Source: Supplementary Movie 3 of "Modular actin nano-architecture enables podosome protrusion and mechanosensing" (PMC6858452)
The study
The authors use super-resolution and live microscopy on primary human dendritic cells, grown from blood monocytes, to study how podosomes are built and how they respond to substrate stiffness. Podosomes are small adhesive, protrusive structures with an actin-rich core surrounded by a ring of adaptor proteins such as vinculin; they often form clusters.

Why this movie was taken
It is the soft-substrate half of a pair; Supplementary Movie 2 shows the stiff substrate (PDMS, about 800 kPa). Here the cell sits on soft PDMS (about 1 kPa). It expresses Lifeact-GFP, which labels filamentous actin, and vinculin-mCherry. Display colours differ from the fluorophores: left panel, actin in magenta; middle, vinculin in green; right, merged, with overlap towards white. Airyscan confocal imaging at 37 °C, one image every 15 s; the printed clock runs from 0 to 25 min. A scale bar is drawn but its length is not stated.

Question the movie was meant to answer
How are actin and vinculin arranged in podosomes on a soft substrate, and how do they behave over time?

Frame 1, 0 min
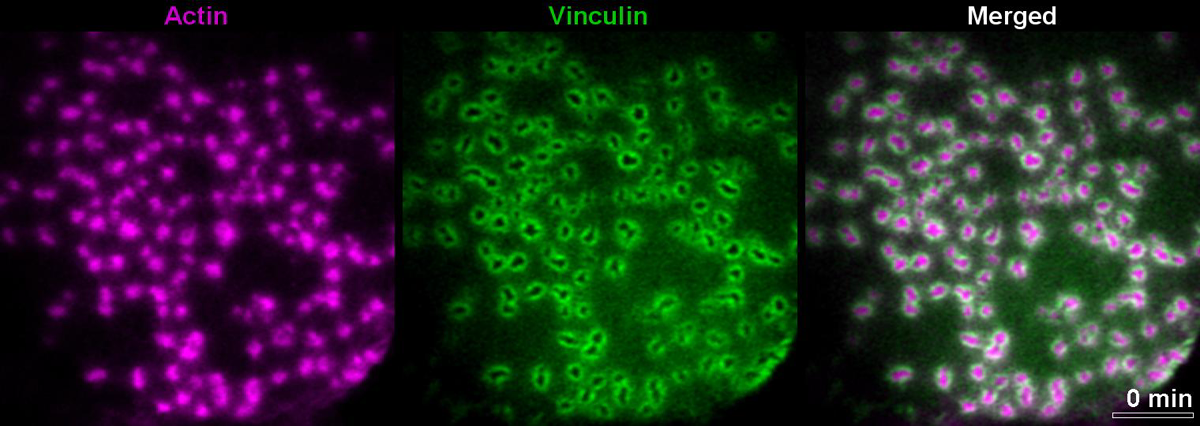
This dendritic cell is gripping a very soft surface through well over a hundred podosomes, all visible at once on its underside. In each one, a core of branched actin, known from other work to be nucleated by Arp2/3, pushes against the substrate. Around it, vinculin and other adaptors link integrins to actin filaments that, with myosin II, pull back against that push. Podosomes can thus act as small force sensors, with vinculin recruitment reporting tension at the ring. The experiment asks what happens to this balance when a 1 kPa substrate yields and offers little resistance.

Here the two parts are clearly assembled: Lifeact marks compact cores, and vinculin closely encircles most of them as separate, narrow rings with dark centres. Lifeact is faint between cores, so any filaments linking neighbours are sparse or too thin to resolve. Some cores are elongated or doubled inside one stretched ring, which could mean podosomes splitting or fusing. Others are dim, perhaps young or dissolving. Podosomes extend close to the cell margin but spare a patch inside the cluster, where vinculin is only diffuse, probably a cytosolic pool. A single frame cannot show turnover; next we need to see whether cores and rings persist, move and disappear together.

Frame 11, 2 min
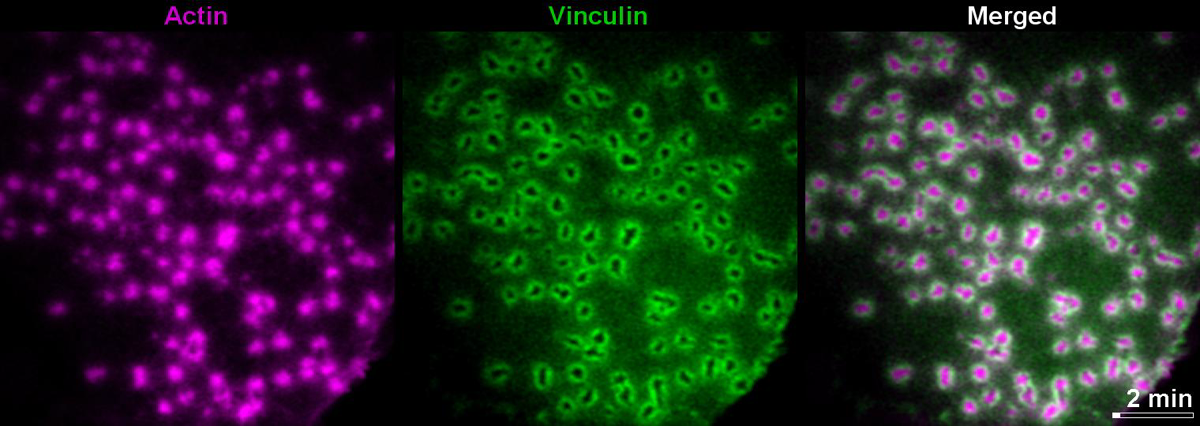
The cell keeps its podosome cluster while individual podosomes rebuild their actin within it. Over two minutes most cores and rings stay close to where they were, so on this soft surface adhesion is not simply collapsing. Beside the core-free patch, a dim, fragmented actin group brightens into a lobed, C-shaped core, and a diffuse neighbour condenses into a compact one. This probably reflects local actin polymerisation outpacing disassembly. Another large core opens a dim centre, perhaps through uneven disassembly or as several cores sharing one structure.

Vinculin changes shape along with the actin: the ring stretches around the enlarging core at the patch's border, and the lobed core also has an elongated, irregular outline. Adaptors and core therefore seem to remodel together, although these frames cannot tell which leads. The nearby cell margin draws in by about a third of the usual podosome spacing. The bright cores that lined it, pressed against a continuous vinculin band, dissolve into a thin ragged actin fringe, and the band thins; only one core there brightens. Podosome loss thus accompanies the retraction, while the interior patch remains largely free of them.

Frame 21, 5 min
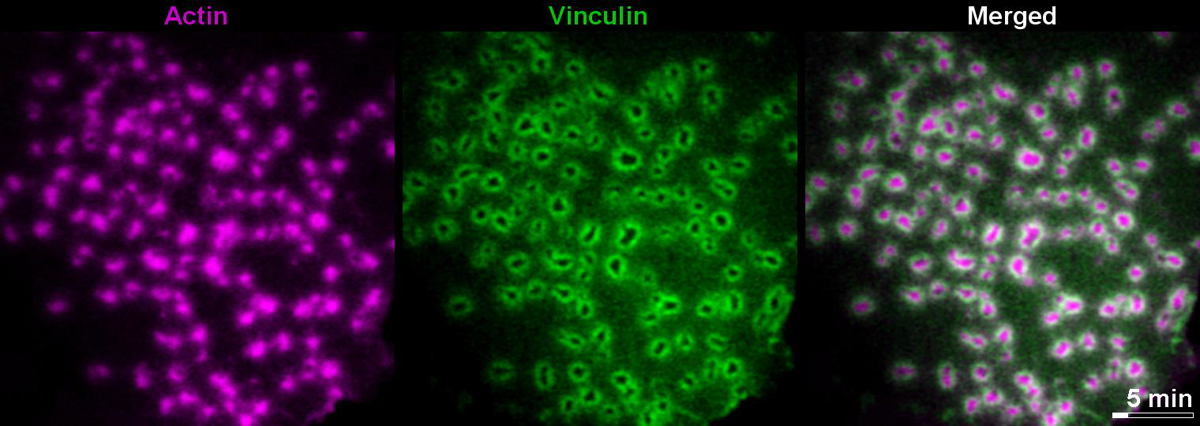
Individual podosomes break up and consolidate while the cluster persists, so stable adhesion here rests on continuous local actin turnover. The large dim-centred core, set apart from the patch on the side away from the nearby margin, loses its closed outline within about two minutes, dividing into smaller pieces; by 5 min one compact core and a weaker remnant stand out. This favours several actin units sharing one structure over simple hollowing, with disassembly probably outpacing nucleation between them. The lobed core beside the core-free patch does the opposite: its gap gradually fills, and vinculin's irregular outline becomes more compact.

Two cores next to it draw together yet keep distinct vinculin rings, so proximity alone does not amount to fusion. Along the patch's far border, small dim actin spots extend a row of cores, perhaps nascent podosomes or fragments from larger neighbours. Vinculin still surrounds most cores, suggesting that adhesive rings adapt as cores reorganise, although their tension is not measured. At the nearby margin, a faint actin fringe now extends outward, so the earlier slight retraction has not continued uniformly.

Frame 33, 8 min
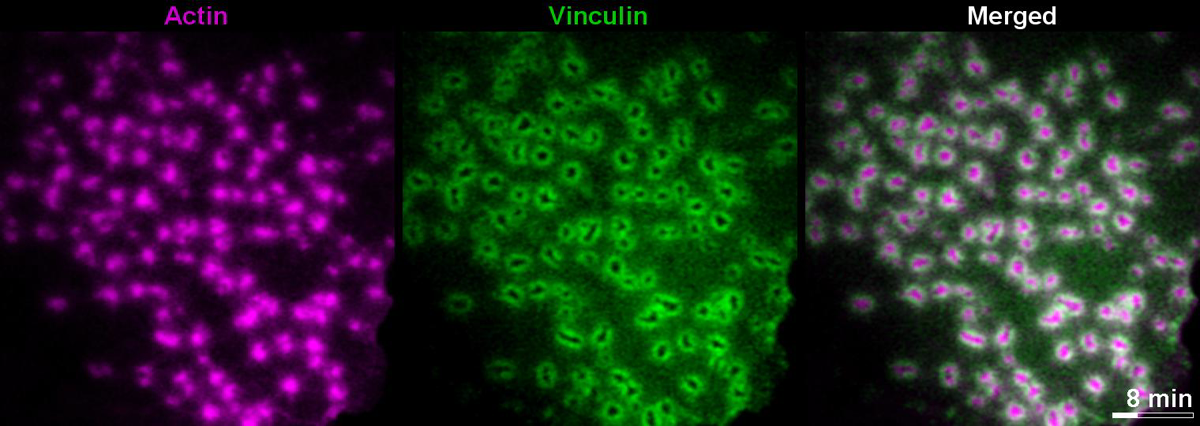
The dendritic cell is redistributing actin among podosomes, with large ones breaking down while small ones mature nearby. The large core on the patch's border, the one whose ring had stretched as it grew, opens within about a minute into a ring of fragments, then resolves into a few smaller cores. Its single wide vinculin ring gives way to smaller outlines, and vinculin fills what had been the actin-rich centre, so the adhesive boundary is redrawn around each new unit. The lobed core across the patch does not share this fate: it stays consolidated and gains actin and vinculin. Another large core farther from the patch shrinks along with its ring.

In the row just beyond the patch's border, diffuse actin condenses into separate cores, and vinculin now rings them clearly, which favours nascent podosomes. The row directly bordering the patch instead thins and breaks, and a core on its margin-facing side fades. Elsewhere on the border, actin fills the gap between two cores to form a short chain, perhaps by fission or by new nucleation beside existing ones. These opposite outcomes a few micrometres or less apart, if podosome spacing is typical, suggest local control of assembly rather than a cell-wide switch.

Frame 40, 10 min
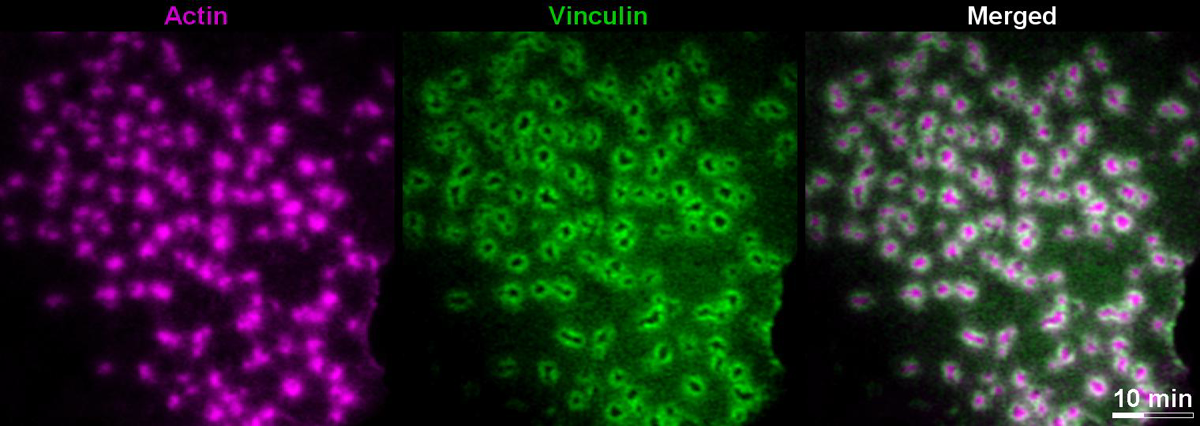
The cell is pulling in one stretch of its nearby margin and losing actin from podosomes around the core-free patch, while the cluster elsewhere persists. That stretch retracts progressively into a concave arc, lined by vinculin and a thin actin band. This resembles a contractile edge under tension, although folded or thickened membrane could also concentrate both signals. The retraction is local: the adjoining stretch keeps a faint actin fringe and moves outward over the same two minutes.

The large lobed podosome on the patch's border loses its patch-facing actin first: those lobes thin into a faint loop and then dim remnants, while the opposite half stays compact inside a smaller vinculin ring. An elongated core across the patch shrinks within about a minute, and several cores farther from the patch on the large podosome's side hollow or fragment. The patch widens slightly as a result. Yet one bordering core becomes more compact, and two neighbours elsewhere fill in between them before actin concentrates at one end. Disassembly is thus regionally biased but not uniform, perhaps through local contractility or reduced Arp2/3 activity.

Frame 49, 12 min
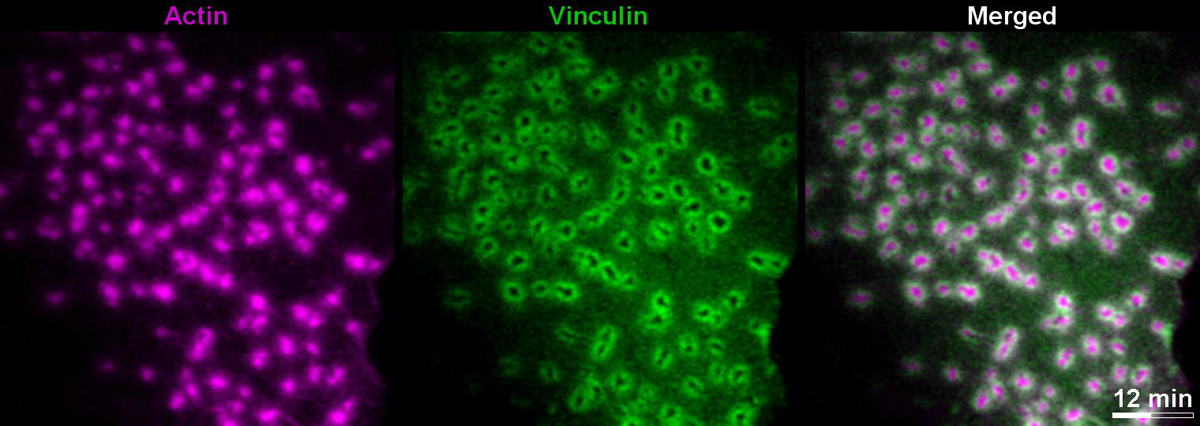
The cell is moving actin between podosomes around the core-free patch, rather than continuing the net loss seen at 10 min. The row ending at the patch brightens over about a minute into a chain of thick cores, each edged by stronger vinculin, while the small core just beyond its end fades away. Farther from the margin, one of two neighbouring elongated cores dims and its ring weakens, as the other grows into a bar inside a lengthened ring. Competition for a limited pool of actin or Arp2/3 could explain such pairs, but independent turnover would look similar.

Growth and loss both pass through open-centred shapes. A bright core beyond the patch hollows within about a minute and then breaks into faint fragments, whereas a small core on the opposite border gathers neighbouring actin into a larger, dim-centred one. Hollowing alone therefore does not predict dissolution. At the still-concave margin, the vinculin lining shrinks to a short stretch, perhaps as tension there redistributes, while a podosome at its corner becomes stronger and elongated.

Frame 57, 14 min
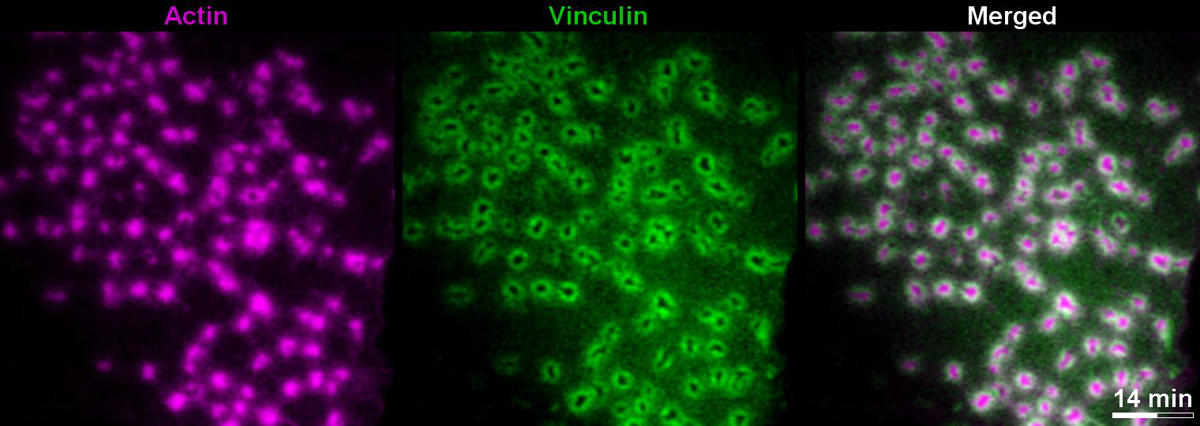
The dendritic cell concentrates actin into one very large podosome while its neighbours come apart. The small dim-centred core on the patch's border, opposite the row, fills in and thickens within about a minute into a bright, many-lobed mass, then holds. Vinculin surrounds the lobes and also appears between them, so this is probably several podosome units packed together rather than one oversized core. Over the same period, the cores on its margin-facing side thin into fragments, one first hollowing, and their rings weaken. That fits competition for actin or nucleators, though independent turnover remains possible.

The chain across the patch loses its recent gain: actin at its far end breaks into dim remnants, while the patch-facing end condenses into a short bar. A long core beyond it narrows and splits into smaller ones.

The concave margin advances again behind a faint actin fringe, leaving a vinculin streak just inside the edge, perhaps an adhesion retained as protrusion resumes. Retraction there was therefore temporary.

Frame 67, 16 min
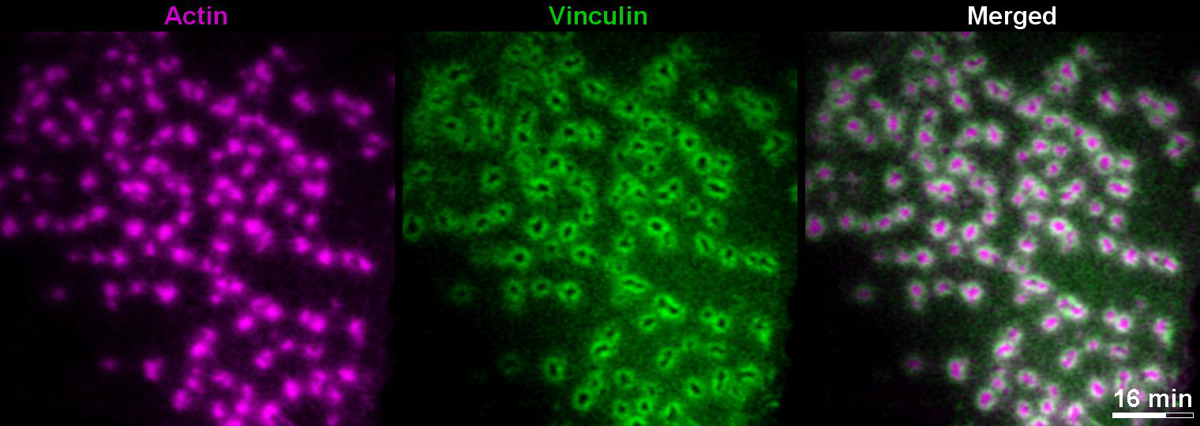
The dendritic cell spreads actin back out from its largest podosome into many smaller ones, reversing the concentration seen at 14 min. The lobed mass on the patch's border begins to dim soon after 14 min and over about two minutes gives up roughly a quarter of its actin signal, narrowing to one compact core from about 15 min; vinculin's partitioned outline contracts around it. A dim-centred core just beyond opens wider first, then closes into a solid bar inside its own ring, so hollowing can also be a step in rebuilding.

Farther from the patch, a faint spot grows into a thick, lobed core with a widened vinculin ring, while diffuse actin toward the margin resolves into an arc of separately ringed cores. Along the patch's border, the elongated core near the margin gives way to a row of small podosomes, probably by fission plus new nucleation. This timing suits actin or nucleators returning to a shared pool, but does not show transfer. The margin itself keeps moving outward and its concavity nearly flattens, so the cell is spreading as its podosomes redistribute. Even at 1 kPa, vinculin rings re-form around the new cores.

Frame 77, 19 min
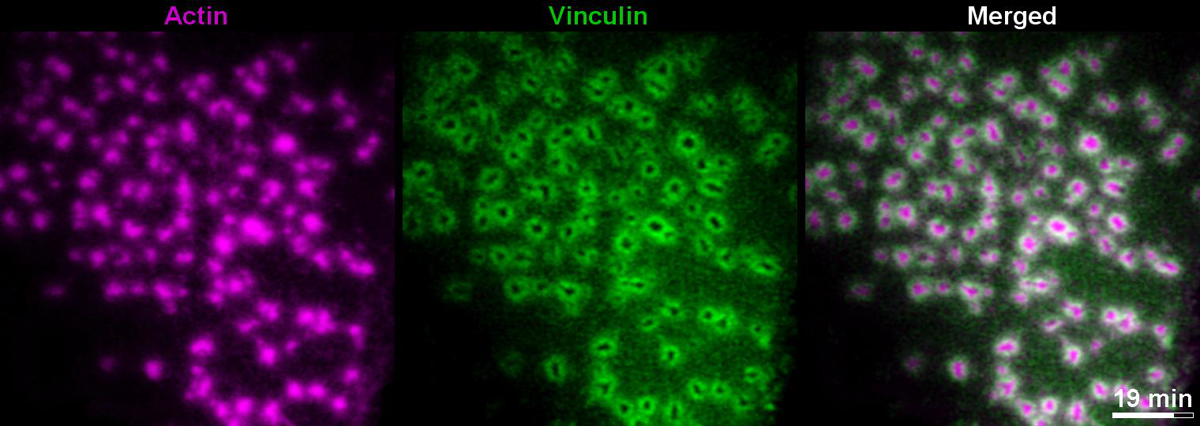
The dendritic cell again concentrates actin into a few strong podosomes while clearing others nearby. A compact core on the patch's border thickens from about 17 min, and its neighbour brightens about a minute later as an elongated core beside it smears into a diagonal trail and dissolves. Farther from the patch, a modest core grows into a large, nearly round one inside a single, brighter vinculin ring. Podosomes can therefore enlarge as one apparent unit, not only as the lobed packing seen at 14 min. The paired brightening suggests that vinculin recruitment rises with core growth, perhaps through greater ring tension.

Across the patch, several small cores and their rings disappear, opening a second core-free area edged by persisting podosomes. Diffuse vinculin remains there, and the nearby margin has advanced beyond where it stood at the start, so the cell has not withdrawn; it has lost podosomes locally while spreading. New membrane extension and podosome clearance thus run side by side. One core within this area gets brighter, so clearance is selective, consistent with competition for actin or nucleators but also with local disassembly signals.

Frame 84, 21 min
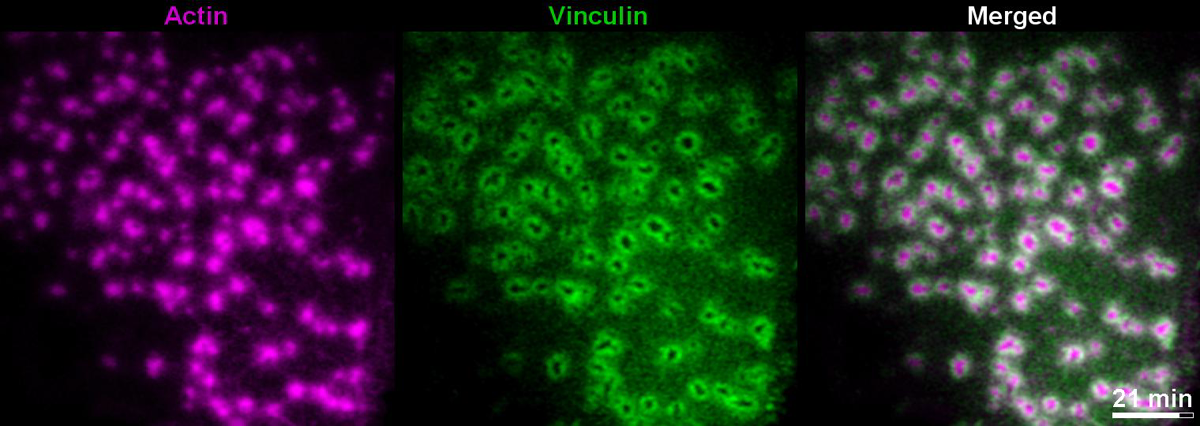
The dendritic cell clears the podosome bridge between its two core-free areas, nearly joining them, while rebuilding podosomes elsewhere. The bridging cores fade over about two minutes: the elongated one thins to almost nothing and its neighbour shrinks to a small spot as their rings weaken. Diffuse vinculin remains, so these podosomes probably disassembled without the cell withdrawing. The row across the first patch also thins at its patch-facing end, leaving a gap.

Growth continues at the edges of this cleared zone. A core near the margin thickens with its ring, and the core surviving inside the second area broadens toward a smaller neighbour. Farther in, diffuse actin condenses into a compact core with a clear vinculin ring, suggesting renewed local nucleation.

The large round core shrinks somewhat and its ring, though still distinct, loses vinculin in similar proportion, so the outline persists while adhesion and core weaken together. The largest border core persists, showing that clearance remains selective. Redistribution of actin or nucleators fits, but separate local controls could produce the same pattern.

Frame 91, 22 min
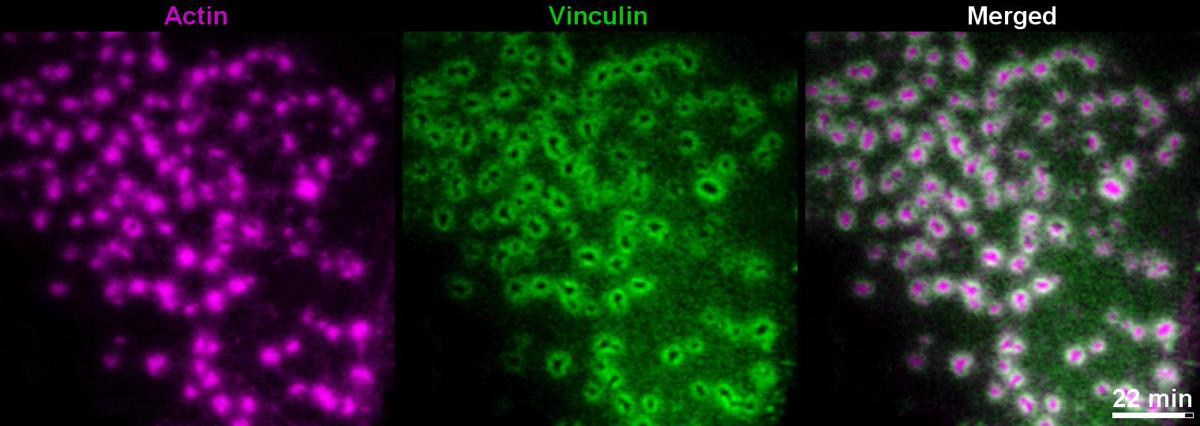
The dendritic cell now dismantles its largest border podosome, which had persisted through the earlier clearing, so selective survival does not mean lasting stability. Its core dims steadily over about a minute and opens into a faint ring of fragments while vinculin still outlines it, with most of its ring signal kept. Actin loss therefore precedes full loss of the adhesive ring here. The neighbouring core stretches and resolves into a short chain, and vinculin divides into smaller outlines around it, which favours fission.

The formerly large round core wastes to a sliver, and its ring vinculin declines alongside the actin rather than after it, so the order of core and ring loss is not fixed from one podosome to the next. Several cores around it fade, opening another sparse zone bordered by an arc of ringed podosomes. Between these losses, one core thickens inside a markedly stronger vinculin ring, and a compact core on the other side of the dividing podosome also brightens. Freed actin or nucleators could feed this growth, although transfer is not shown.

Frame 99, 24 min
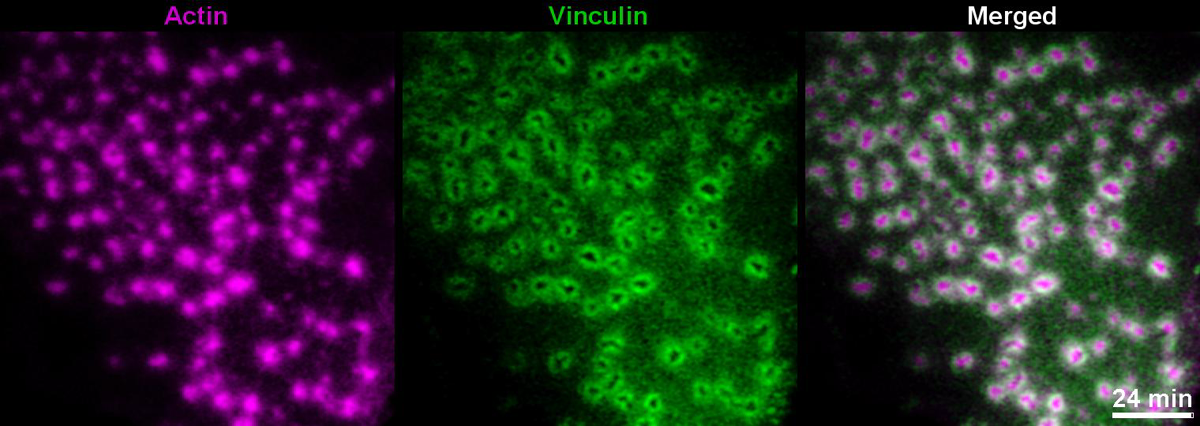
The dendritic cell rebuilds podosomes in and beside its sparse zones as other podosomes come apart, so the recent clearing did not become a general loss of adhesion. Next to the core that had thickened inside a strong vinculin ring, faint actin spots condense from about 23 min into a chain of cores, and vinculin becomes visible around them. That core keeps its strength at first, then dims and becomes lobed as the chain matures, which fits sharing of actin or nucleators but also independent turnover.

Hollow cores meet different fates. The dividing border podosome was not fully dismantled: its fragments condense into one smaller core while its neighbour thickens into a lobed mass with a widened vinculin outline. Another open ring of actin, deeper in the cluster, dissolves along with its vinculin. Elsewhere, two adjoining cores broaden into one mass that then opens in the centre. Near the patch, scattered actin gathers into a single bright core inside a clear ring, showing that adhesive rings still assemble at 1 kPa. The margin has meanwhile continued outward, its edge carrying faint actin and small vinculin streaks, so podosome rebuilding accompanies continued spreading.

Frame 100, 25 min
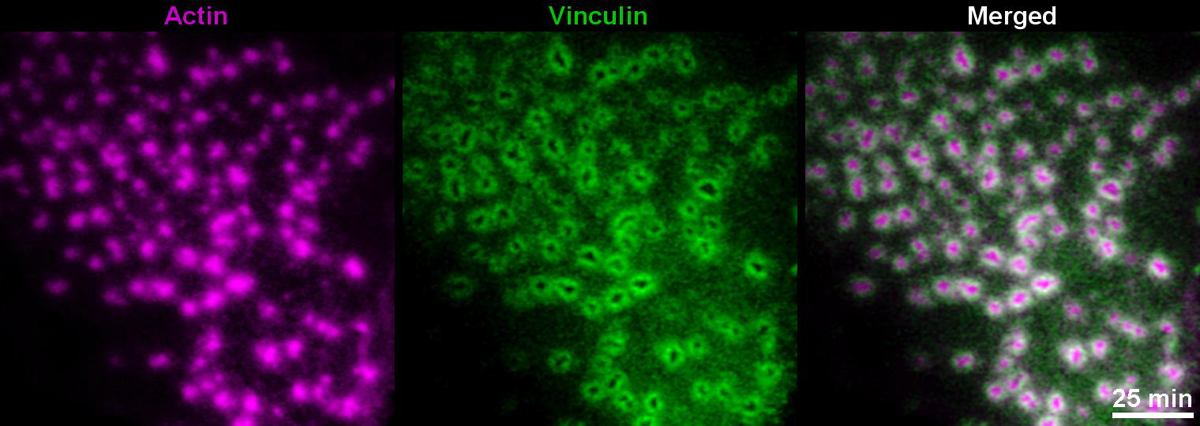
The dendritic cell ends the movie still building podosomes inside its sparse zones, while others thin or open nearby. Beside the strong core in one such zone, a smaller core, which had briefly dimmed, brightens again and its vinculin ring becomes distinct. Its larger neighbour does not shrink and even strengthens slightly, so direct competition between adjacent podosomes is not needed here. Closer to the cluster, a faint actin spot in the cleared area broadens into a modest core with only weak vinculin around it, its actin having risen before its vinculin, perhaps a podosome whose core leads its ring.

The lobed border mass keeps its elongated part while the lobe beside it thins, and another core deeper in the cluster opens into a C.

Only 15 s separate this image from the last, so most podosomes have had little time to change; over the last full minute turnover continues at its usual pace rather than settling. Across 25 min at 1 kPa, cores and vinculin rings keep reassembling while the cluster persists, so a soft substrate does not prevent ring assembly. Whether tension or turnover differs from the stiff surface requires the paired movie.

